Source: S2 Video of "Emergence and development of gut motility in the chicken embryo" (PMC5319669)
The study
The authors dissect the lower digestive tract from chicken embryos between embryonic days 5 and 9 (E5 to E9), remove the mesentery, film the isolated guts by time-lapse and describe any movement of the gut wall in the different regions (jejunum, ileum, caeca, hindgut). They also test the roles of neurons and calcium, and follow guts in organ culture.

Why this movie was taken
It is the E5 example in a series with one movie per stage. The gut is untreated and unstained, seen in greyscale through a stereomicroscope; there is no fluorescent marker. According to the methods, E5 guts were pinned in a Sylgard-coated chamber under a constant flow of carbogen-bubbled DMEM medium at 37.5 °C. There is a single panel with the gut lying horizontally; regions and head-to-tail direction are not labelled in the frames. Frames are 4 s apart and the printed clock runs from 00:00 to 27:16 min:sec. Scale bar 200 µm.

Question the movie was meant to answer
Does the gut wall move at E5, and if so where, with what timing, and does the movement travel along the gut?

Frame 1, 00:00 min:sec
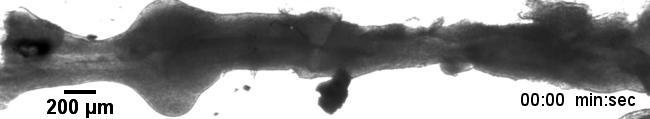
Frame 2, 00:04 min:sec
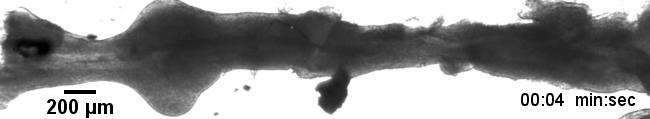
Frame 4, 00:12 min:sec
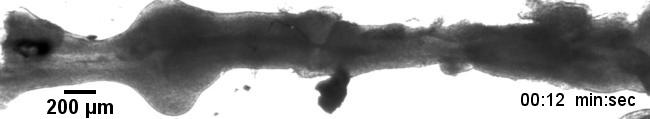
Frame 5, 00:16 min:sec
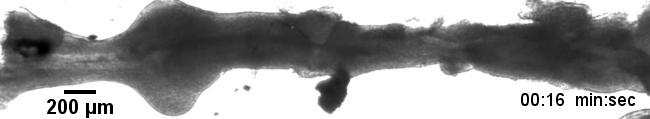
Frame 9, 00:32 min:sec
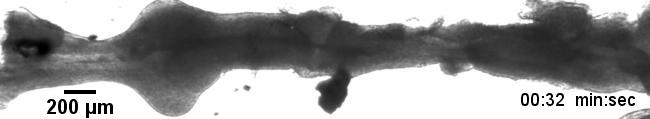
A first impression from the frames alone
Each beat may be a small rotation of the umbilical segment, not a simple bend. In every event described in the notes, the ileum moves away from the remnant side, the jejunum beside the remnant moves the other way, and the remnant shifts toward the caeca. One-sided shortening of a tube held at both ends would most simply push both flanks the same way. Opposite flank movements, plus a hanging tag that swings toward the caeca, are the pattern of a segment turning about a pivot near the umbilicus. The sizes roughly agree: about 3 µm at a tag some 300 µm off the axis implies about 0.01 rad, and so about 5 µm at mid-ileum. The cause could be an obliquely acting muscle patch, a pull on the remnant's root, or S-shaped buckling. This reading also weakens the reported 1% wall shortening between remnant and spur, because the tag hangs outside the wall and its swing alone changes that distance.

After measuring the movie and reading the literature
Early gut beat is two-step bend, not rotation
In one 5-day chick gut, each slow beat first pushes the umbilical region and jejunum one way and about 11 seconds later throws the ileum the other way, so the opposite movements of the two sides are real but do not come from the segment turning like a rigid lever about a fixed point.

The question was whether the first beats of the chick gut at E5 are a small rotation of the umbilical segment. Only one E5 gut was filmed, so nothing here is tested between animals, and the test for one-sided wall shortening came out mixed.

The observation stands. There are 23 beats about 71 s apart. At the peak of all 22 usable beats the ileum lies about 5 µm away from the remnant side and the jejunum about 3.6 µm toward it, and the remnant has shifted toward the caeca. Debris, pin and random-time averages show nothing comparable.

Rigid rotation is not supported. First, opposite movement is only the end state. Twelve to sixteen seconds earlier the umbilicus moves toward the remnant side in 22 of 22 beats, with the jejunum in 21, while the ileum is still. The ileum follows about 11 s later in 22 of 22, and the neutral point shifts in all 20 beats where it could be located; a pivot would stay put. Second, the gut beyond the umbilicus tilts more steeply than the ileum in 22 of 22, whereas an artificial rigid turn reads as even. Third, the remnant turns against the gut in 22 of 22, its root dragged further than its tip. Fourth, two marks on the remnant-side edge of the ileum approach by 2% in 22 of 22, far beyond what artificial rotation gives, so the shortening is not a by-product of the swinging tag.

Some results go against a simple bend. The opposite edge at nearly the same level also shortens, by about 0.8% in 22 of 22, while mid-gut does not. The wall does spin locally in the claimed direction, and a straight segment fits the outer profile as well as two bending patches.

The premise was also too strong: in a model tube held at both ends one off-centre patch can push the flanks opposite ways. I favour a two-step, non-rigid bend. That muscle acts more on one side is inference, helped by the broken, uneven staining of one E5 section in Fig 5. Passive buckling, a pull at the remnant's root and twist about the long axis remain possible.

At E6 the umbilicus and both neighbours move the same way. The paper reports distal-jejunal contraction only, with no ileal motion at E5; sideways motion is not described or plotted. Side-dependent gut contraction is known in adult duodenum. What is left is a repeatable delayed swing of the ileum in one gut. Marking both walls in several E5 guts, filmed faster from two angles, would settle the cause.

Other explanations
A. Rigid rotation about a pivot near the umbilicus (10%). For: opposite flanks 22/22, positive spin, straight-segment fit R2 0.96 outside the umbilicus. Against: moving neutral point 20/20, unequal slopes 22/22, counter-turning tag 22/22, shortening 22/22.
B. One off-centre contracting patch in a tube held at both ends (10%). A clamped-beam model shows it can give opposite flanks, so the finding's premise is too strong; but the best single patch reaches only R2 0.67.
C. Passive buckling of the ileum pushed by jejunal contraction (30%, overlaps with the best explanation). For: ileum later in 22/22; paper finds very faint ileal alpha-actin. Against: local 2% shortening of the ileal remnant-side edge, though compression by buckling could produce some of it.
D. Pull on the remnant's root by its own muscle (15% as contributor). For: root leads tip 22/22; vascular alpha-SMA at the umbilicus (PMC12680748). Against: umbilicus and jejunum first move the other way.
E. Twist about the long axis or out-of-plane tilt: not excluded; may explain part of the tag's apparent turn.
F. Drift, flow, focus, compression: excluded as the source by still debris and pin and by agreement of odd and even beats.

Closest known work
Nearest: PMC5319669 (opened), the source: same beat, described as distal-jejunal contraction with incomplete muscle. Left as new: the sideways, two-step motion including the ileum, in one gut.
PMC5900429 (opened, passages): review; longitudinal (pendular) contractions compared at mesenteric and opposite sites of duodenum. Same: side-dependent contraction. Differs: not embryonic, no bending of a pinned tube.
PMC12680748 (opened, passages): chick alpha-SMA by E5.5 high on both sides of the umbilical vessel; no motion.
PMC11458798 (opened, passages): first mouse calcium waves with barely visible contractions; no bending in passages read.
PMC8874353 (opened, passages): maps wave origins from E8, often at the jejunum-ileum border; no lateral motion in passages read.
PMC9465477 and PMC8206791: search listing only.

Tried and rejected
The claim that tag swing makes the 1% shortening: spur-to-root shortens 6.8 µm, of which 6.0 lies between spur and bleb, without the tag. Strict one-sided shortening: narrowed after the level-matched opposite edge also shortened in 22/22. Bleb-root (17/22 shorten, 0.4 µm) and n283-n345 (6/22) show no clear strain. Horizontal optical flow in featureless tissue too noisy. Affine exx of -2.4% not relied on. Beam patch positions not unique. E6 hindgut edge values unreliable. S4 and S9 components were mostly compression cycles.

